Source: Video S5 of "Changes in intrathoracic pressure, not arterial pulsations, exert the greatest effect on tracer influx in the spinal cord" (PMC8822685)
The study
In anaesthetised male Sprague Dawley rats, the authors alter breathing mode, blood pressure or heart rate separately, inject fluorescent tracers into the CSF at the cisterna magna, and follow their movement along and into the spinal cord.

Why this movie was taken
It is the raised blood pressure case, one of a set that also covers ventilated control, spontaneously breathing and tachycardic animals. The rat is mechanically ventilated and given phenylephrine (target mean arterial pressure 140 mmHg), with hexamethonium to prevent reflex heart rate changes. Live two-photon imaging through a window at the upper thoracic cord; single panel, x-y plane. Blue: 1 µm fluorescent microspheres in the CSF. Red: fluorescent dextran inside blood vessels (probably tetramethylrhodamine, from the colour). Crosses (+) mark manually tracked microspheres; dotted lines are their tracks. Only some spheres are tracked; static ones were excluded. Printed clock 0.00 to 119.48 s; scale bar 50 µm.

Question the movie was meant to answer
How do microspheres in the spinal subarachnoid space move, relative to the blood vessels, when blood pressure is raised?

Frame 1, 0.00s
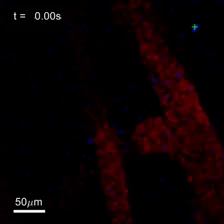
The surface of the rat's upper thoracic cord is bathed in CSF, which fills the subarachnoid space around the pial vessels. Dextran in the plasma outlines a large vessel, roughly 60-80 µm wide, with a short side branch, and a narrower neighbour that fades at one end, probably where it leaves the optical plane. One frame cannot tell artery from vein. The dark surroundings are unlabelled and may include both CSF space and tissue.

From other work, spinal CSF oscillates with each heartbeat and breath, usually with a smaller net drift, and arterial wall pulsation is one proposed driver. In mouse brain, acute hypertension altered arterial wall motion and reduced net perivascular flow. Here phenylephrine constricts resistance vessels through α1-receptors to raise pressure, while hexamethonium blocks autonomic ganglia and so prevents reflex slowing of the heart. Ventilation fixes the breathing mode. The test is therefore whether pressure itself changes CSF movement.

At the start, one tracked microsphere lies beside the large vessel, some tens of micrometres outside its lumen, so it probably reports CSF there. Another bright spot abuts the narrower vessel without a tracking mark and could be a stationary sphere; many fainter specks may be noise. No track exists yet, so direction, speed and pulsatility remain unknown.

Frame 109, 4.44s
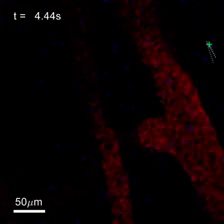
CSF beside the large vessel is pulsing with what is probably the heartbeat, while drifting slowly toward the level of the side branch. The tracked microsphere runs repeatedly along a path roughly parallel to the vessel, in strokes of about 30-65 µm, and reverses within 0.1-0.2 s. The motion repeats about five times a second, near 300 per minute. This group reports about 330 beats and 50-52 ventilator breaths per minute in comparable anaesthetised rats (PMC13403395), so the heart fits and the ventilator is far too slow.

The stroke's midpoint advances about 25 µm in the first 2.5 s, near 10 µm/s, then holds. The upper part of the large vessel dims and returns at the same rhythm, so the cord itself probably pulses through the optical plane with each beat. The region around the branch shifts by only about 10 µm and does not drift, so fluid motion, not tissue motion, carries the sphere's longer strokes and its advance.

The spot beside the narrower vessel did not persist, so my suggestion of a stationary sphere is unsupported. Without the control movie, none of this can be attributed to raised pressure.

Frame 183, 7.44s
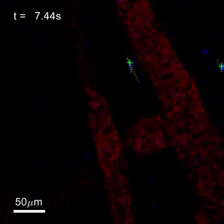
CSF on both sides of the large vessel is pulsing along it and, after the brief hold, creeping forward again. A second tracked microsphere appears between the two vessels. Its strokes reach about 80 µm until 6.2 s, and once it covers about 100 µm in 0.08 s, over 1 mm/s. They shorten to roughly 35-60 µm as it drifts nearer the large vessel's wall, which fits wall drag. The original sphere, on the far side, covers about 30-45 µm. The two swing up and back almost exactly in step, which suggests one shared pressure pulse moving the fluid. The side branch shifts by only about 10 µm, so tissue motion alone cannot explain these strokes.

Both stroke midpoints advance in the same direction, toward the level of the side branch, by about 25-30 µm in 2.5 s. Peak motion is therefore about a hundred times faster than net transport. The uneven drift could reflect local channel geometry, sphere depth or ventilation; whether it is headward or tailward cannot be read here.

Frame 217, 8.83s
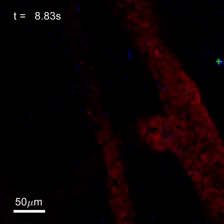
CSF keeps pulsing along both sides of the large vessel, but the forward creep has reversed slightly. Between the vessels the microsphere still covers strokes of about 35-50 µm, yet its midpoint slips back some 15-20 µm in about a second, and the far-side sphere slips less. The drift may therefore include a slower oscillation, perhaps ventilation. This comparison is tentative because tracking is broken up.

The fluid reverses quickly: this sphere travels about 35 µm toward the branch in 0.16 s and is most of the way back 0.08 s later, as the heartbeat would require. When both spheres are visible they reverse together.

The pulsation also reaches well outside the narrower vessel, where a sphere far from either wall runs about 105 µm toward the branch level and back, around 8.0-8.1 s. Strokes there are more than twice those beside the large vessel, so the pressure pulse acts across the local CSF space and moves open fluid furthest.

The far-side sphere disappears briefly, probably past the field edge or out of plane. By the end the sphere between the vessels is unmarked, though a short streak there is probably the same sphere moving during the scan.

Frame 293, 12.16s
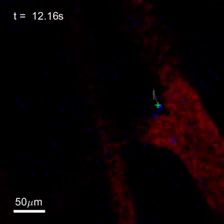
CSF beside the large vessel is now carrying its pulsing microsphere steadily forward, so the forward creep has resumed. The sphere between the vessels still reverses in strokes of roughly 15-40 µm, but its midpoint advances about 70 µm along the vessel in 3 s, near 24 µm/s. It ends in the corner where the side branch leaves the large vessel. The branch shifts far less, so tissue movement cannot explain this transport.

The advance outlasts two or three ventilator breaths at the 50-52 per minute this group uses (PMC13403395), which weakens my idea that the drift is a ventilatory oscillation. A slower swing remains possible.

The far-side sphere still reverses in step with it early on, then reaches the field edge and is lost. By the end both vessels fade in part, so the cord has probably moved through the optical plane. A second, unmarked bright spot sits against the branch; it may be another sphere, moving or trapped.

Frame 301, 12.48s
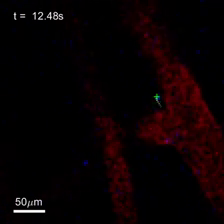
CSF in the corner between the large vessel and its side branch is still pulsing, but the microsphere's strokes look shorter there. It backs out of the corner by about 14 µm in 0.16 s. At the end it is near the same place, yet its fresh track shows another dip toward the corner in between, so one return trip fits within about 0.16 s. That is fast enough for a rat heartbeat and much too fast for the ventilator.

The strokes now span roughly 15-18 µm, against about 27 µm in the preceding track, mostly because the sphere no longer swings as far back. Drag from the nearby vessel walls probably slows fluid in this pocket, though 0.3 s is too short to establish slowing or to say whether forward drift has stopped. The branch also shifts by several micrometres, so some of the displacement is cord movement.

The unmarked spot against the branch is gone, which argues against a trapped sphere; it may have left the plane or been the tracked sphere caught twice during one scan.

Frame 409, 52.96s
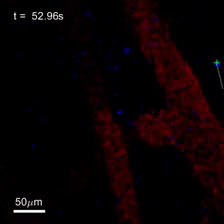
CSF pulsation fills this stretch of the subarachnoid space, and past the side branch slow transport now runs backward. In the corner, the sphere keeps making strokes of about 15 µm until 12.9 s. Outside the narrower vessel strokes are far longer: about 80 µm at 30.7 s, then about 120 µm in 0.08 s at 31.0 s, near 1.5 mm/s, before the sphere turns back.

Between the vessels past the branch, a microsphere pulses by 15-30 µm while advancing about 70 µm toward the branch from 48 to 50.7 s, near 25 µm/s. That is the opposite way along the cord to the earlier drift. A second sphere there goes the same way, and an unmarked one at the narrower vessel's edge creeps about 35 µm with it, near 11 µm/s and almost without pulsing, probably because it lies in slow fluid near the wall. Net drift therefore has no fixed direction. It may swing slowly in time, or the branch may set up a local recirculation; no sphere on the branch's other side was tracked then to decide.

The last backward stroke, on the far side of the large vessel, is only one phase of a pulse. The vessel's upper part fades and returns without an obvious change in width, which supports reversible cord movement through the optical plane rather than lasting constriction.

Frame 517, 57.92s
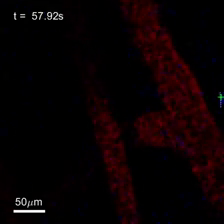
CSF on both sides of the large vessel pulses and drifts together toward the side branch, the opposite way along the cord to the transport seen past the branch at 48-51 s. On the far side, tracked microspheres make strokes of about 40 µm, and their midpoint moves some 50 µm toward branch level over 5 s, near 10 µm/s, fastest in the first second. This assumes the restarted tracks follow one sphere. Between the vessels, a bright sphere, tracked only part of the time, probably advances about 45-55 µm from 53.2 to 54.3 s, then only 15-20 µm more by 57.5 s, when it is lost. Its strokes also shorten as it nears the corner.

Matched drift on both flanks, including the early burst, suggests a shared pressure gradient rather than a current peculiar to one vessel wall. It spans several likely breaths without returning, further weakening a ventilatory explanation. The far-side strokes look shorter later, probably because the sphere crosses the field edge, so weaker pulsation cannot be inferred.

The region around the branch shifts several micrometres without drifting and without a clear change in width; cord motion therefore does not account for the drift.

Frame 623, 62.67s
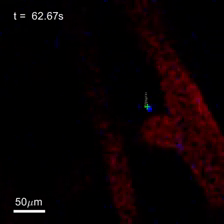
CSF between the vessels keeps pulsing while carrying a microsphere slowly toward the side branch, and the pulsation seems to weaken as the sphere nears the branch. Its strokes first span nearly 40 µm along the large vessel, vary between 20 and 35 µm on the way, and are only about 15-22 µm close to the branch. Over about 3.8 s the stroke's midpoint advances roughly 35-40 µm, near 10 µm/s, if the restarted tracks follow one sphere. The pulse again repeats about five times a second.

This second approach strengthens the earlier suggestion that flow is damped in the corner, probably by wall drag or by the branch obstructing the channel. In mouse brain, perivascular flow is also slow inside arterial bifurcations and near walls (PMC6242982). Short, restarted tracks could still understate the strokes.

Deeper in the corner, an unmarked bright spot swings only about 10-20 µm from 58.8 to 61.3 s and edges inward by less than 10 µm. It is probably a sphere in sluggish fluid, which would fit this damping.

The upper vessels dim and recover in time with the pulse. The cord therefore still moves, but it does not travel along the vessel, so it cannot explain the drift.

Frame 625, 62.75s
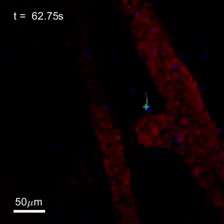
CSF beside the branch is almost still at this instant: over 0.08 s the microsphere moves only 2-3 µm, mostly sideways, and sits at the branch-side end of its short track. It is probably pausing as the stroke reverses. However, 0.08 s could be about half a rat cardiac cycle, so this near-standstill neither confirms weaker pulsation in the corner nor shows that drift has stopped.

The vessels move more than the sphere. The branch tip shifts about 9 µm sideways, and the large vessel's inner edge shifts about 12 µm farther from the branch, while its outer edge moves much less. The vessel therefore looks wider, and its faded end brightens. This is probably the cord moving within and through the optical plane, since so large a change is unlikely to be pulse distension of the wall. The sphere does not follow this shift, which supports its being suspended in CSF rather than attached to the branch.

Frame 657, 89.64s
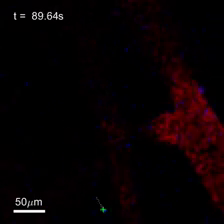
CSF in the branch corner was reversing, not stalled: within 0.17 s the microsphere moves about 11 µm away from the branch. By 63.24 s it is almost back at that point, but its folded track shows another dip toward the branch in between. These strokes, roughly 15-25 µm, fit cardiac pulsation in a confined pocket and show no clear forward drift over half a second.

Later, CSF outside the narrower vessel carries a sphere about 85 µm along the vessel at 81.4 s, again showing that pulsation is larger in this wider region. Between the vessels, far from the branch, another sphere first traces a loop only about 15 µm across at 81.2 s, but by 81.7 s a sphere at nearly the same place has made a stroke of about 70 µm. The small loop was therefore probably one part of the beat rather than weak pulsation there, so short strokes remain a feature of the corner. The clock skips about 18 s and then 7 s, so net transport cannot be followed.

At 89.64 s the narrower vessel and the upper large vessel fade, while the branch tip appears about 25 µm shorter. Larger cord movement through the optical plane is likelier than phenylephrine constriction, since both vessels dim together.

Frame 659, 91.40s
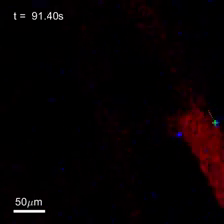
CSF hugging the far wall of the large vessel is still moving: a microsphere there has run about 22 µm along the wall, past the level where the side branch begins. This short, straight track shows no reversal, so it could be one phase of a pulse. At 89.64 s an unmarked spot sat on the same wall, roughly 55 µm back along the vessel. If it is the same sphere, its direction fits the drift at 53-63 s, but two snapshots 1.4 s apart cannot separate transport from stroke phase. (The clock drops the leading zero of the hundredths, so the printed 91.40 s is 91.04 s.)

The cord has moved further through the optical plane. The large vessel loses about 80 µm of visible length above the branch, the branch nearly vanishes, and the inner edge retreats 8-14 µm while the outer edge barely shifts. Such uneven loss suits a tilted vessel leaving the plane better than constriction.

A bright, untracked spot, probably a microsphere, now lies where the branch lumen was imaged before, so the plane there has probably passed from lumen into CSF. Its motion is unknown.

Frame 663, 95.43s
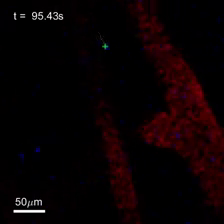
CSF along the far wall of the large vessel is pulsing, which resolves the one-way track in my last note. Between 91.04 and 91.12 s the microsphere ran about 30 µm beyond its present position and came back, making a stroke of roughly 60 µm overall. Out and back within 0.08 s means speeds near 0.9 mm/s even beside this wall. It sits about 9 µm further along the wall than before, so most of the motion reversed; net transport remains unproven.

Meanwhile, the unmarked spot at the branch moves only about 5 µm and dims. It could be a stuck sphere, or one in sluggish fluid, as the damped corner suggested.

By 95.43 s the large vessel, branch and narrower vessel are all back, at about their former extent. That recovery supports reversible cord movement through the optical plane, and weakens constriction as the cause of the loss.

Another sphere between the vessels, far from the branch, has a track about 25 µm long, roughly parallel to them. After the clock gap, it says nothing about drift.

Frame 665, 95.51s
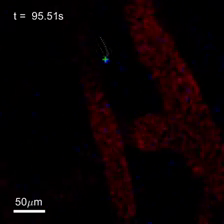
CSF between the vessels is now in the phase of its pulse that runs toward the side branch: far from the branch, the microsphere moves about 20 µm along the vessels with almost no sideways displacement. In 0.08 s that is roughly 250 µm/s, a modest net speed beside the fastest strokes, and the track is now folded into nearly parallel lines, so the sphere also reversed in between and its true speed was higher. This is fast enough for heartbeat-driven flow. Net transport cannot be read from this stroke.

The cord moves differently. Both vessels shift mainly sideways, the branch tip extends about 12 µm closer to the narrower vessel, and the branch moves only about 5 µm along the sphere's direction. Tissue motion therefore explains little of the stroke. About 40 µm more of the narrower vessel comes into view while the large vessel's upper part fills in, probably because the cord is returning through the optical plane rather than because the vessels are dilating.

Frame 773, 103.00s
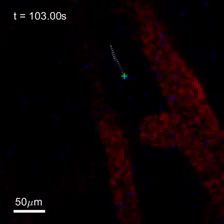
CSF between the vessels carries a pulsing microsphere forward through most of this stretch, so the drift toward the branch is back. From 98.8 to 103.0 s its strokes lengthen from roughly 20-40 µm to about 65 µm, while its midpoint advances some 60 µm, near 15 µm/s. The restarted tracks follow on closely enough that one sphere is likely. The pulse again repeats five times a second. Well outside the narrower vessel, perhaps 75 µm from its wall, another microsphere runs about 55-60 µm parallel to it. Such large strokes away from any wall argue against motion confined to a thin perivascular sheath.

On the far side of the large vessel a bright spot, probably a stuck sphere, stays within a few micrometres from 97.7 to about 102 s. It shows how little the tissue moves in the plane, so the swings and the advance belong to the fluid.

The plane now shows more of the vessels. From 96.0 to 99.4 s the branch repeatedly reaches the narrower vessel, and a faint, oblique continuation appears beyond it, so the branch probably joins or crosses that vessel. It then shortens again. This reversible change fits cord movement, with no convincing constriction.

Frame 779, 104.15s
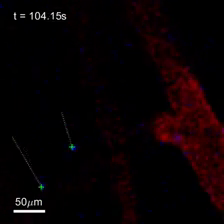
CSF well outside the narrower vessel is pulsing as one body, with longer strokes farther from the vessel wall. Two microspheres, about 115 and 55 µm from that wall, are swinging away from the branch level at 103.79 s, and by 103.95 s both have turned and run back. Their tracks then span about 90 and 55 µm. This gradient fits wall drag, though depth is unknown, and further weakens a thin perivascular sheath. The outer sphere's net 67 µm in 0.16 s implies at least 400 µm/s, and more if it turned in between.

At 104.15 s both lie within 7-12 µm of their previous positions. Faint folding of the outer track suggests a full beat in between rather than a pause, so this shows no net transport.

The narrower vessel dims within 0.16 s, then the branch shortens; renewed cord movement through the optical plane is likelier than constriction. A spot overlapping the branch base lies where the untracked one sat at 91 s, and is probably the same sphere in CSF above or below the lumen.

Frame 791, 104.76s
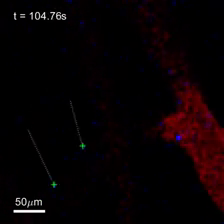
CSF outside the narrower vessel is pulsing at about five cycles per second, plausibly the heartbeat. Both microspheres return to the same end of their strokes about every 0.2 s, while the outer one is caught partway between returns. Its repeated folded tracks imply a backward stroke of roughly 80 µm plus part of the return within 0.08 s, or over 1 mm/s if the clock holds, well above my previous minimum.

The cord pulses at this rhythm too: the narrower vessel brightens and dims with each cycle, suggesting heartbeat-linked movement through the optical plane rather than constriction.

Across similar phases, the spheres shift 16-20 µm toward the narrower vessel, while the large vessel's outer edge hardly moves. The fluid therefore has a slower sideways component, perhaps ventilatory; 0.6 s cannot establish net transport.

The inner strokes lengthen from about 57 to 74 µm despite this approach, so distance from that wall alone does not set stroke length as I suggested. The spot at the branch base stays nearly fixed, favouring a trapped sphere.

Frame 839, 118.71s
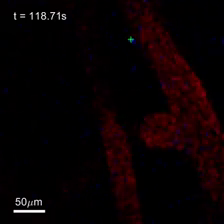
CSF pulsation is longest in this stretch. Strokes beside the narrower vessel reach about 115-150 µm by 105.51 s, roughly twice those just measured there. At 107.5 s a microsphere runs about 180 µm in 0.08 s. On the side facing the large vessel, another turns within about 65-70 µm near 110.3 s, then runs about 120 µm away from the branch level and about 165 µm back by 110.92 s. These bursts exceed 2 mm/s, and the fastest run the same way, from the side away from the branch past its level. Long strokes here strengthen my point that distance from the wall alone does not set stroke length. The narrower vessel stays nearly dark throughout, so the plane may lie in more open fluid above or below it; depth could therefore explain the larger strokes. Clock gaps leave net drift unreadable.

The spot at the branch base stays within about 7 µm until 114.51 s, while nearby fluid swings by a hundred micrometres or more, further favouring a trapped sphere. By 118.71 s it is gone, but both vessels have returned and the branch tip lies about 30 µm nearer the narrower vessel, while the large vessel's outer edge hardly moves. Return of the cord through the plane explains this better than release or dilation. A newly marked sphere near the large vessel has no track yet.

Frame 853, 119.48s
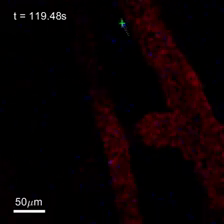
CSF beside the large vessel is still pulsing as the recording ends, in much shorter strokes than the longest seen earlier. A microsphere 15-20 µm from the wall moves about 30 µm away from the branch level, stays near that point at each sampled moment for some 0.35 s while its folded track shows dips in between, then runs back about 31 µm and away again by 23 µm. The return takes 0.08 s, nearly 400 µm/s. Its path stays parallel to the vessel, and the branch-side turning point shifts only about 5 µm, so the 29 µm start-to-end displacement is mostly stroke phase, not reversed transport.

Short strokes this near the wall fit drag, although depth could also explain them. The branch tip shifts up to about 11 µm, mainly sideways, so cord movement cannot produce the lengthwise stroke, and neither vessel clearly narrows.

Overall, fast, probably cardiac oscillation dominates a slower drift. The drift usually runs toward the branch level in one direction along the cord, but ran the opposite way past the branch around 48-51 s. Only comparison with control recordings could show whether raised pressure alters either.

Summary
CSF in the subarachnoid space of the upper thoracic cord oscillates along the pial vessels about five times a second, and a much slower drift rides on the oscillation. Wherever one microsphere can be followed for seconds (0-13, 53-63 and 99-103 s), its motion repeats at 5.0-5.2 cycles per second, about 300-310 per minute, and seems to include two swings toward the branch in each beat. That is probably the heartbeat: this group's comparable rats run near 330 beats and 50-52 ventilator breaths per minute (PMC13403395). Spheres on both sides of the large vessel swing in step. Strokes are usually 25-80 µm. They shrink to about 15-25 µm in the corner beside the side branch (12.2-12.9 and 61.5-63.2 s), exceed 100 µm outside the narrower vessel (8 and 31 s), and reach about 165-185 µm in 0.08 s, over 2 mm/s, at 107.5 and 110.9 s. Drift toward branch level runs at roughly 10-25 µm/s (0-2.5, 5-7.5, 9-12.9, 53-63 and 98.8-103 s), but slips back slightly at 7.5-8.8 s. Past the branch it runs the opposite way along the cord at 48-50.7 s, at about 10-25 µm/s. The cord also moves through the optical plane, quickly with each beat and slowly over tens of seconds, so the vessels dim, shorten and return by the end with no convincing constriction. The driving force is not visible; arterial pulsation and cranial CSF pressure waves are both plausible.

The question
Under raised pressure, microspheres mostly move back and forth, roughly parallel to the vessels, on both sides of the large vessel and well outside the narrower one. The motion therefore fills the wider space rather than a thin perivascular sheath. The movie answers this descriptive question well for the oscillation (5.0-5.2 cycles per second in six separate stretches) and partly for net movement (9-12.9, 53-63 and 98.8-103 s one way, 48-50.7 s the other). Overall net flow, headward or tailward direction and vessel type remain unresolved, because few spheres were chosen and tracked and the recording skips. The movie cannot show what raised pressure changes. In the ventilated control recording, tracked spheres also swing by tens of micrometres, so long strokes alone are not a sign of raised pressure; animal and site differ, so stroke sizes cannot be compared fairly from one movie of each.

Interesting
1. CSF strokes vary several-fold with place and shrink as spheres approach the branch corner, twice (9-12.9 and 58.6-63.2 s). Wall drag may create sheltered pockets where tracers linger; in mouse brain, perivascular flow is also slow inside arterial bifurcations (PMC6242982). A spot at the branch base that holds still from 104 to 114.5 s is probably a trapped sphere. I am fairly confident of the short strokes, less so of their cause, since depth is unknown. Fast volumetric imaging could map stroke length against depth and wall distance.

2. Net drift has no fixed direction. Spheres on both flanks of the large vessel drift together toward branch level at 53-58 s, suggesting a shared pressure gradient, yet three spheres past the branch had moved the opposite way seconds earlier. A slow swing lasting several breaths or a recirculation around the branch could explain this. My confidence is moderate in the reversal, low in its cause. Automated tracking of all spheres on both sides of the branch at once, over minutes and with airway and arterial pressure recorded, would separate the two.

3. The vessels brighten and dim at the same five cycles per second as the spheres, in most stretches from 0 to 104.8 s, and the large vessel's upper part is dimmest around the phase when CSF swings toward the branch. The cord therefore pulses through the plane in step with CSF, and may help move it or be moved by it. The shared rhythm is clear, and the irregular sampling makes an aliased rate unlikely; the cardiac link is only probable without an ECG. Imaging with ECG and an axial tissue marker could test which moves first, and pacing could test dependence on rate.

